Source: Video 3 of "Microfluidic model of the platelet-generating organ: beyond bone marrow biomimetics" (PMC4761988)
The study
The authors perfuse human megakaryocytes (the large cells that give rise to blood platelets), grown for 12–14 days from umbilical cord blood cells, through microfluidic channels filled with pillars, and test how the cells behave there. The PDMS channels and pillars are coated with von Willebrand factor (VWF), and the pillars stand in a regular array tilted 10° to the channel.

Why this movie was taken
It follows a single megakaryocyte over a long time in the pillar array under continuous flow. It is a single-panel, greyscale time-lapse seen from above on an inverted microscope; no fluorescent marker is described for it. The top-left white arrow gives the mean flow direction (left to right); triangular white arrows are annotations added by the authors. The printed clock (apparently h:min:s) runs from −00:01:58 to 01:16:50, with zero set by the authors at an event of the followed cell; distinct images are about 12 s apart, inferred from the clock. Scale bar 20 µm.

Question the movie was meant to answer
How do the position, shape and length of a megakaryocyte change over time among VWF-coated pillars under flow?

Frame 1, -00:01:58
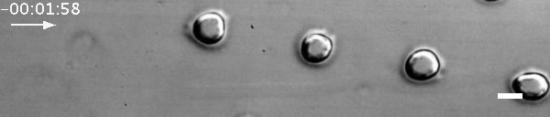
The system is a stripped-down marrow sinusoid. A megakaryocyte is carried by flow into posts coated with VWF, the adhesive protein that megakaryocytes, like platelets, bind through the GPIb-IX-V receptor. In the body, megakaryocytes push extensions through the vessel wall into blood, where shear helps draw them into proplatelets that break up into platelets. From other work, microtubule sliding drives proplatelet elongation, the actin-myosin cortex resists or remodels it, and membrane stored in the demarcation system supplies new surface. Here the pillars offer anchorage while the fluid pulls, so the experiment asks whether a captured cell stays put, moves or stretches, and how fast.

About two minutes before the authors' time zero, no megakaryocyte can be confidently identified as captured or elongated. The four strongly refracting bodies are best read as pillars rather than cells: they are evenly spaced and descend downstream at about 10°, matching the array. Small irregularities on some pillar edges could be adherent cell material or debris. The most downstream pillar looks oval, with a faint smudge on its upstream side; a cell pressed there is possible but unproven. Faint rounded shapes upstream are probably out of focus. This is therefore the baseline, with adhesive sites and flow in place and no visible extension yet.

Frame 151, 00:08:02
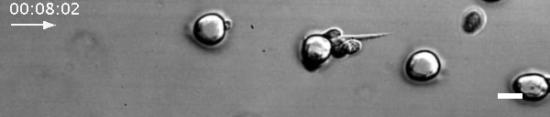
The VWF-coated pillar has captured a megakaryocyte, and the cell has begun to stretch downstream. A rounded cell touches the second pillar's lee side at -00:14 but is gone by -00:06; another is attached at 00:02, stays, and is a spindle by 01:22, so zero marks lasting capture. GPIb-VWF bonds probably hold its upstream end while fluid drag pulls the free end. The cell tapers and lengthens from roughly 20 µm to nearly 30 µm by 04:42, then a thin process reaches about 45 µm from the pillar by 08:02, an average of about 4 µm/min. Its alignment with flow supports drag-assisted extension; microtubule sliding and membrane unfolding may contribute, but neither is visible.

The swelling near the tip at 06:18 is a visitor, not redistributed content: a second cell settles on the base at 05:30, slides along the process to its tip and is gone by 06:42, leaving the process intact. The rounded bodies crowding the base at 08:02 are likewise new cells, arriving one after another from 07:30. Other material had already lodged on this pillar's upstream side by 04:42, so capture is not limited to the wake.

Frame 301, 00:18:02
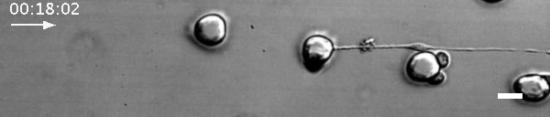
The megakaryocyte is being drawn into a long, tethered, proplatelet-like thread while its thicker body leaves the anchoring pillar. The crowd at the base is gone by 09:46, confirming separate, loosely held cells, and exposes a spindle-shaped body continuous with the process. The tip then advances from about 45 to 170 µm from the pillar by 15:46, averaging roughly 16 µm/min, and leaves the field by 16:02. Between 16:10 and 16:18 the body and the distal rods jump about 18 µm downstream together, and the tether behind the body lengthens by as much. So sudden a step suggests that the tether yielded, or that something out of view tugged the thread. The spindle swelling, probably the displaced cell body, lies near 47 µm at 16:26 and 70 µm at 18:02.

This outpaces the roughly 1 µm/min reported for proplatelets in static culture, so drag probably dominates, with VWF bonds holding the tether and reserve membrane supplying surface. The rods and thin gaps along the distal thread, already visible by 15:46, may be early proplatelet segmentation, but no release is visible. Rounded bodies on the thread at 11:22, 14:42 and 15:46 are passing cells, each gone shortly afterwards. The next pillar captures a cell by 09:46 and holds two by 18:02; neither forms a comparable thread.

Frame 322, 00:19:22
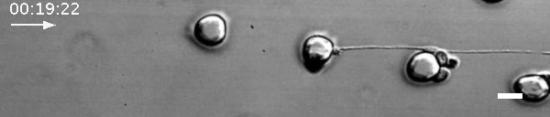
The megakaryocyte is still being paid out as an intact tethered thread, but its advance slows. A thin gap in the distal thread moves about 15 µm downstream between 18:02 and 18:58, close to the earlier rate, then barely moves until 19:22. Thread material is therefore probably being carried along, rather than only the unseen tip growing. The spindle swelling reaches the next pillar and becomes hard to distinguish from the thread. It may be thinning, or snagging on that VWF-coated surface, which could explain the slowdown. This makes the earlier reading of it as the main cell body less certain.

A granular clump, perhaps debris or a platelet-like aggregate, travels along the thread at a similar pace, comes to sit beside it and is gone by 19:14. The thread survives this, so no platelet release from the megakaryocyte is shown. By 18:58 small material has lodged where the tether meets its pillar, and by 19:22 the next pillar has captured a third rounded cell.

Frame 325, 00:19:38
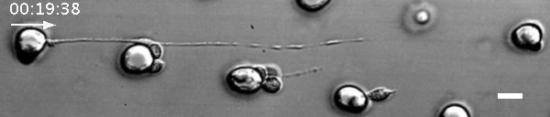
The megakaryocyte now shows what its stretching has produced: a tethered proplatelet-like thread that ends freely in the flow. The field has been shifted downstream, exposing a tip about 255 µm from the anchoring pillar, with little length change between 19:30 and 19:38. The distal 100 µm or so alternates thicker rods with barely resolved links and curves gently, while the upstream part is smooth and straight. Tension should be highest near the anchor, where the tether carries the drag on everything downstream, and the slacker end may let the cortex and microtubules gather membrane and cytoplasm into platelet-sized segments. No segment is seen leaving, though earlier losses out of view are possible. No bulky body sits at the tip; the pale swelling against the next pillar remains the only candidate.

Other captured cells stretch too: one pillar's cluster trails a beaded process of about 30 µm, and the next holds a spindle-shaped cell. The third cell reported at 19:22 was gone by 19:30, so its attachment was transient.

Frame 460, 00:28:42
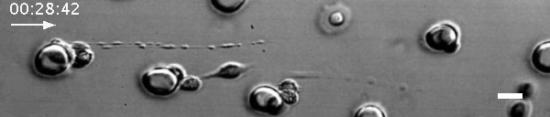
The megakaryocyte's thread changes anchors, breaks into beads and loses its far end. Until 21:06 it hardly changes. By 22:34 the stretch between its two pillars bows sideways, and more so at 24:10, while the tip advances only about 25 µm. The second pillar therefore holds the thread, supporting the earlier snagging idea; the earlier claim that tension peaks at the first anchor no longer fits. Extra length in an unloaded arm could come from active elongation or inflow of membrane and cytoplasm.

Between 25:30 and 25:38 the first anchor gives way, leaving a small rounded remnant, and the freed arm swings downstream of the second pillar beside the original strand. Newly exposed to drag, it stretches at roughly 80 µm/min from 26:18 and turns into a row of beads reaching about 250 µm from that pillar at 27:22. By 27:30 every bead beyond the authors' arrowhead, about 60 µm of thread, is gone at once. Both strands then draw back by about 25 µm within a minute and settle, leaving one beaded line of about 160-170 µm. The sudden loss with recoil points to rupture and release rather than slow retraction or defocus, though no piece is caught in flight. Cortical contraction between swellings probably helps form the beads.

A neighbouring captured cell elongates to roughly 95 µm, comes away from its pillar by 23:54 and is gone by 24:26, so turnover continues.

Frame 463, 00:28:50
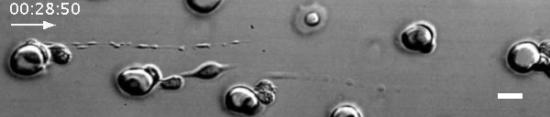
The megakaryocyte's beaded thread holds steady over these seconds. The field has been shifted about 20 µm downstream again. Once that is subtracted, the beads keep nearly the same order and spacing, and the last clear one remains about 170 µm from the pillar. The recoil that followed the loss at 27:30 has therefore ended: the shortened thread's tension and the drag on its beads are close to balance, and nothing visibly detaches.

The neighbouring megakaryocyte material seems to yield slightly: the small body at its pillar looks more drawn out, and the spindle beyond has perhaps shifted a few micrometres downstream. That would fit slow stretching under drag, but the change is near the limit of what can be judged. The faint beaded strand farther downstream is not this spindle's continuation, since it was already there at 24:42, before this spindle elongated; its own anchor is not visible.

Two dark rounded bodies near the downstream edge are gone, so they were probably unattached cells in transit. The newly exposed pillar already carries cells on its lee side.

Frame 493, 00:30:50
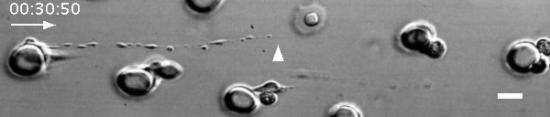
The megakaryocyte's beaded thread is stretching again, unevenly and still attached. Two neighbouring mid-thread beads move downstream by about 12 and 18 µm, so the link between them lengthens from roughly 22 to 28 µm and fades. From about 30:10 the upstream bead nearly stops while its partner continues. The second bead also closes on the rod ahead of it. Drag is probably thinning the weakest links while cortical contraction gathers material into swellings. The last clear bead is now about 180 µm from the pillar, marked by the authors' arrowhead; no release is visible.

At the anchor, the rounded body disappears by 30:26, leaving a short tapered process, while the thread holds independently.

The neighbouring spindle slides about 13 µm downstream as its tail thins, is gone by 29:38, and the small body behind it follows by 29:46; both were probably torn free. Another cell occupies that pillar by 30:18. The faint beaded strand downstream persists and stretches after the spindle has gone, confirming that the two are separate.

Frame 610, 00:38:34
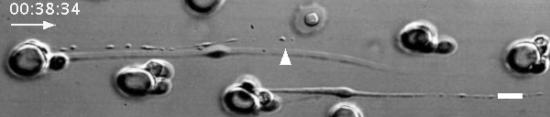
The old megakaryocyte thread sheds two end beads in succession, while two more megakaryocytes repeat its stretching. Its end bead runs out to about 190 µm from the pillar at roughly 25 µm/min, is gone at 31:22, and the beads behind it step a few micrometres back. The next end bead then draws out across a link of about 40 µm and is gone at 34:34. Each loss lies at the authors' arrowhead and takes one frame interval, so rupture of the thinnest link is likelier than defocus. Between them, mid-thread swellings about 36 µm apart close to about 6 µm, the downstream ones moving against the flow. Drag alone cannot do that, so cortical contraction or elastic shortening is gathering material there. Later the remaining segments advance again, leaving an end bead about 190 µm out.

Beside that thread, a second cell's spindle body travels along a tether from about 45 µm to 135 µm from the shared pillar between 34:42 and 38:34, at roughly 20-25 µm/min, with a smooth process reaching about 275 µm. On a lower pillar, another cell's body moves out more slowly, from about 20 to 70 µm, while its process lengthens past the field edge and beads distally by 37:22. Both cells support reading the first cell's swelling as its displaced body, and show that beading can begin without anchor failure. Rounded cells around both pillars come and go without elongating.

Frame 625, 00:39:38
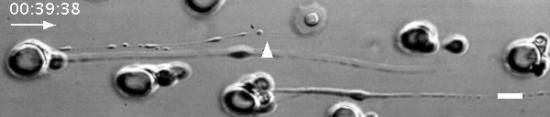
The old megakaryocyte thread probably releases another terminal piece, then stretches again from a shorter end. The bead 190 µm out, and the faint specks around it, are gone by 38:50, and the authors' arrowhead moves back toward a new end about 155 µm from the pillar. No fragment is caught in flight, but at flow speed it could leave within one frame interval. Loss across the long, unresolved link supports drag breaking the thinnest connection. The new end then advances to about 170 µm by 39:38, while beads near the anchor barely move and the next rods shift progressively farther, so stretching is concentrated distally.

The second cell's body keeps sliding, from about 135 to 155 µm, while its process lengthens past 300 µm; the lower cell's body moves roughly 12 µm.

On a downstream pillar, a rounded cell draws away on a narrow neck, either starting to elongate or about to detach. Elsewhere, rounded cells arrive and leave within seconds, so most captures remain weak.

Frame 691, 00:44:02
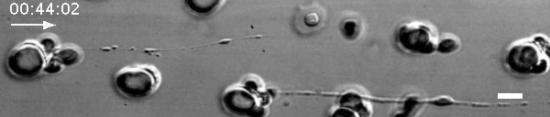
The second megakaryocyte is lost whole, while the older beaded thread sheds only one more end piece. The second cell's body speeds downstream, from about 155 to 255 µm from the shared pillar by 43:22 (roughly 27 µm/min), as its process beads. It is still there at 43:46; by 43:54 body, tether and process are all gone. Anchor failure or a break near it is the likeliest cause, since a distal break should leave a tethered stump; cells crowding that pillar from 43:22 may have helped.

The old thread's terminal bead draws out to about 180 µm at 39:46, under the authors' arrowhead, and is gone at 39:54, again with no fragment seen leaving. The remaining end then advances only about 10 µm, so lower drag on a shorter thread may explain its survival.

The lower cell's body slides about 70 µm farther out, slowing after 43:22. Beside it, another spindle moves about 25 µm in 48 s, then vanishes by 43:30. On the downstream pillar, the cell on a narrow neck is gone by 39:46, favouring detachment; a successor draws out on its own neck and is gone by 41:06. Early stretching therefore often ends in release.

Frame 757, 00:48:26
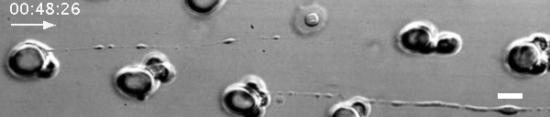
The lower megakaryocyte keeps feeding cell material downstream as its tether thins and beads. Its spindle body slides from about 140 to 195 µm from its pillar, averaging roughly 12 µm/min. Near the anchor, the once continuous tether becomes fine and dotted, while a thicker, undulating strand remains beyond the neighbouring pillar. Beading upstream of the body suggests that drag draws out cytoplasm and the cortex pinches what is left. The strand may be touching that neighbouring VWF-coated pillar, and continuity past it is now uncertain.

The older thread sheds nothing visible. Its end bead advances about 15 µm by 46:18, then holds near 190 µm, while beads closer to the anchor stay put or creep slightly upstream, so stretching again falls on the distal links. A fainter row of small beads beside it slides downstream and fades, possibly remnants of the second strand.

Its pillar is almost bare at 45:30, yet the thread persists, so the visiting rounded cells do not hold it. They keep turning over; one stretches on a neck at 47:38 and is gone by 48:26.

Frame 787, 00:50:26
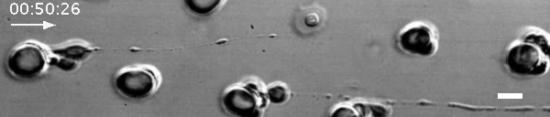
The shared pillar captures new megakaryocytes and at least one begins stretching, while the old beaded thread is drawn slightly back toward its anchor. Cells gather in the pillar's wake by 49:06. By 50:26 one is a tapered spindle reaching about 35-40 µm from the pillar, overlapping the thread's base, with a smaller elongated cell beside it.

The thread's proximal beads move roughly 10 µm upstream and the mid-thread beads about 6 µm. The end bead retreats by about 9 µm by 49:30 and then regains most of it, so drag re-extends the distal link while the rest stays shortened. The retreat begins as the cells arrive: they may deflect or shield the thread's base, letting it shorten; cortical contraction is another possibility. No piece is visibly lost.

The lower megakaryocyte's body speeds up to roughly 20 µm/min and leaves the field by 50:02, so a general loss of flow is unlikely. Its dotted tether persists while the strand beyond slides downstream.

Elsewhere captures remain brief: the second pillar loses its cells by 49:30, and a downstream cell elongates on its neck, then vanishes by 49:06.

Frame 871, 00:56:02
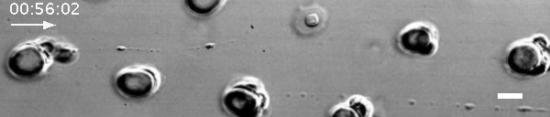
The old megakaryocyte thread stretches at its far end, sheds that end, and springs back. The end bead advances from about 185 to 210 µm from the pillar, mostly after 53:14, while the link behind it lengthens from roughly 43 to 68 µm. It is present at 55:06, marked by the authors, and gone at 55:14. The next bead steps about 4 µm upstream in the same interval and about 10 µm by 56:02. That recoil shows a real break rather than defocus, since losing the bead's drag lets a tensed thread shorten, though no fragment is seen leaving.

The proximal bead creeps upstream by about 11 µm in total, even at 52:18 when the anchoring pillar is almost bare. This weakens my earlier idea that new cells shield the thread; cortical contraction is likelier. The spindle seen at 50:26 is gone by 50:42 without breaking the thread, and its replacements also elongate only briefly.

The lower megakaryocyte's trailing strand slides downstream at roughly 10 µm/min, its smooth stretch giving way to spaced beads behind the departed body.

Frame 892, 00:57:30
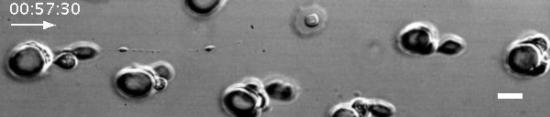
The lower megakaryocyte's trailing strand breaks and is lost in one step. Its beads creep only a few micrometres downstream until 56:50, then most of the row beyond the neighbouring pillar is gone by 56:58. Its upstream end stays behind and springs back: two beads just past that pillar jump about 15 µm upstream, and the faint dots nearer the anchor about 5 µm. The strand therefore parted under tension a short way beyond the pillar, and the tension had reached the dots upstream, so the pillar was not gripping it firmly. Cells spreading over that pillar's lee side may have helped by pressing on the strand, but the thinnest link could have failed unaided.

The older thread sheds nothing. Its end bead stays near 135 µm from the anchor and recoil has paused, so the shortened thread may be near a balance between drag and its own tension.

New captures keep entering the first stage of stretching. On an upper downstream pillar, a cell slides into the wake by 56:18 and draws out on a narrow neck over the next minute. At the shared pillar, two tapered cells move outward together after 57:14, reaching about 40 µm, which could be slipping as much as elongation. The second pillar, bare until 57:06, gains cells again.

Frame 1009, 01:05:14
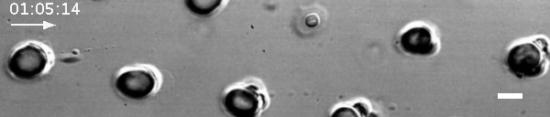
The old megakaryocyte thread draws back toward its anchor, then loses most of its remaining length. Both beads move upstream by about 20 µm; the end bead covers roughly half of that by 58:42 and stops after 01:01:22, so the balance suggested earlier did not last. The first step coincides with loss of the two tapered cells beside its base, so slackening of contact or changed local flow may add to cortical contraction. The proximal bead keeps creeping back, lengthening the link again, and at 01:04:02 the end bead, marked by the authors, is gone. The proximal bead, trailing faint dots, then swings sideways and recoils about 20 µm in the next 72 s, fast at first and then slowing. This is how a tensed thread behaves when its end load is cut, so the link broke and its end was released, though no fragment is caught leaving.

The tapered cells' loss favours slipping over growth. The necked cell downstream reaches nearly 50 µm and is gone by 58:42, its successor by 01:00:02, and later captures stay brief, while the lower megakaryocyte's dotted tether persists.

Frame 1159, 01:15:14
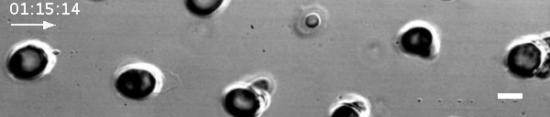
The old megakaryocyte thread has almost wholly drawn back into its anchor. Its remaining bead moves about 16 µm upstream and ends against the pillar's lee edge, with only a few faint dots beyond it. The bead retreats both while rounded cells sit beside it and while the pillar is bare, as at 01:11:14 and from 01:12:58 to 01:13:30, so cortical contraction or elastic recoil of the lightly loaded stump explains this better than shielding. With most of the thread lost, too little drag probably remains to keep it extended.

The lower megakaryocyte's dotted tether slides slowly downstream until 01:07:06. At 01:07:14 its dots near the pillar are gone, and a longer row of spaced beads appears at once beyond the neighbouring pillar, roughly in line, then barely moves. The tether may have slipped downstream in one step and caught again, perhaps pulled by the cell passing there at that moment, but another cell's process is possible.

New captures still mostly fail. Necked cells on the second pillar and the lower megakaryocyte's pillar are gone by 01:07:38, and a spindle reaching about 50 µm from the next pillar vanishes by 01:08:58. Only the farthest downstream pillar clearly accumulates cells.

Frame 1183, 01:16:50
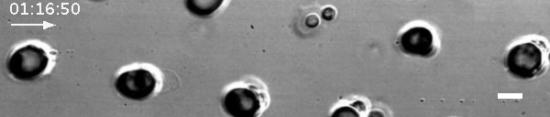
The megakaryocyte first followed is now only a stump, its bead still against the lee edge of its pillar with a few faint dots beyond, so retraction has probably run its course. The downstream bead row creeps only about 2 µm, so an unresolved link probably still holds it.

New captures keep failing at the neck stage. On the lower megakaryocyte's pillar, one cell stretches on a neck by 01:15:30 and is gone by 01:15:46; another arrives at 01:16:18, draws out on a neck and is gone by 01:16:42. Both necks meet the pillar at the same small residue, which stays behind and may favour capture without holding firmly. Elsewhere, a small body moves about 17 µm off its pillar, then vanishes; whether it is a fragment or a small cell is unclear. Even the farthest pillar loses cells, so its accumulation was not lasting.

A rounded cell, apparently the same one throughout, travels at roughly 4-7 µm/s across the open space and just past a small fixed body. That body has not moved since it came into view and sits at a regular site of the pillar array, so it is probably a stunted pillar rather than a resting cell. The slow passage, when other cells cross the field between frames, suggests that the moving cell touches a channel surface, possibly rolling on VWF through brief GPIb bonds.

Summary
VWF-coated pillars hold megakaryocytes, probably through GPIb, while flow pulls on whatever is free. The followed cell is captured at time zero, stretches to about 45 µm by 08:02, and becomes a thread about 255 µm long by 19:38 as its probable body slides downstream. The thread snags on a second pillar and loses its first anchor at 25:38; the freed arm stretches quickly and beads. Ends are then lost in single steps at 27:30, 31:22, 34:34, 38:50, 39:54, 55:14 and 01:04:02, all marked by the authors and probably released as platelet-sized or longer pieces. What remains draws back, leaving a stump by 01:15:14. Drag probably drives elongation and link failure, while cortical contraction or elasticity shapes beads, gathers them against the flow and shortens the remnant; microtubules may contribute unseen. Two other megakaryocytes form comparable threads from about 34 min: one is lost whole by 43:54, and the other's body leaves the field by 50:02, its strand breaking at 56:58. Most later captures detach early.

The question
The movie answers most of it. Position: the cell is held first by one pillar and then by another (22:34–25:38), while its probable body moves downstream. Shape: it goes from rounded (00:02) to spindle (01:22), smooth thread (12:10), partly segmented thread (from 15:46), beads (27:22 onward) and stump (01:15:14–01:16:50). Length: it grows from about 20 to 255 µm in 20 min. Measured from the second pillar, it then reaches about 250 µm at 27:22, falls to about 160–170 µm by 28:42, swings between about 150 and 210 µm until 55:06 as ends stretch and break, and drops to about 135 µm by 56:02 and a few tens of micrometres by 01:05:14. The overall course is clear, and recoil after several losses supports true rupture. Less certain are the body's identity, total length while the tip was out of view, and what the lost pieces become, since none is caught in flight.

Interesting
1. Megakaryocyte bodies slide away from their anchors along tethers, at up to about 27 µm/min. Fairly sure for the two later cells, less so for the first. The body may act as a drag anchor that pulls out membrane. Test with nuclear and membrane dyes at several shear rates, with or without microtubule inhibitors.

2. The thread holds tension. Lost ends are followed by recoil, about 25 µm in a minute after 27:30 and 20 µm in 72 s after 01:04:02, and between losses beads creep upstream even when the pillar is nearly bare. The tension could be active (myosin) or elastic; the movement is clear, the cause uncertain. Test with blebbistatin, stopped flow and laser cutting of links.

3. Many captured cells form a neck and vanish, while few make long threads; residue at one site seems to favour recapture. Persistence may depend on maturity, bond number or deposited material. Transient capture is well supported; the residue effect is tentative. Test by sorting on ploidy or GPIb level, blocking GPIb or αIIbβ3, and comparing fresh with used pillars.

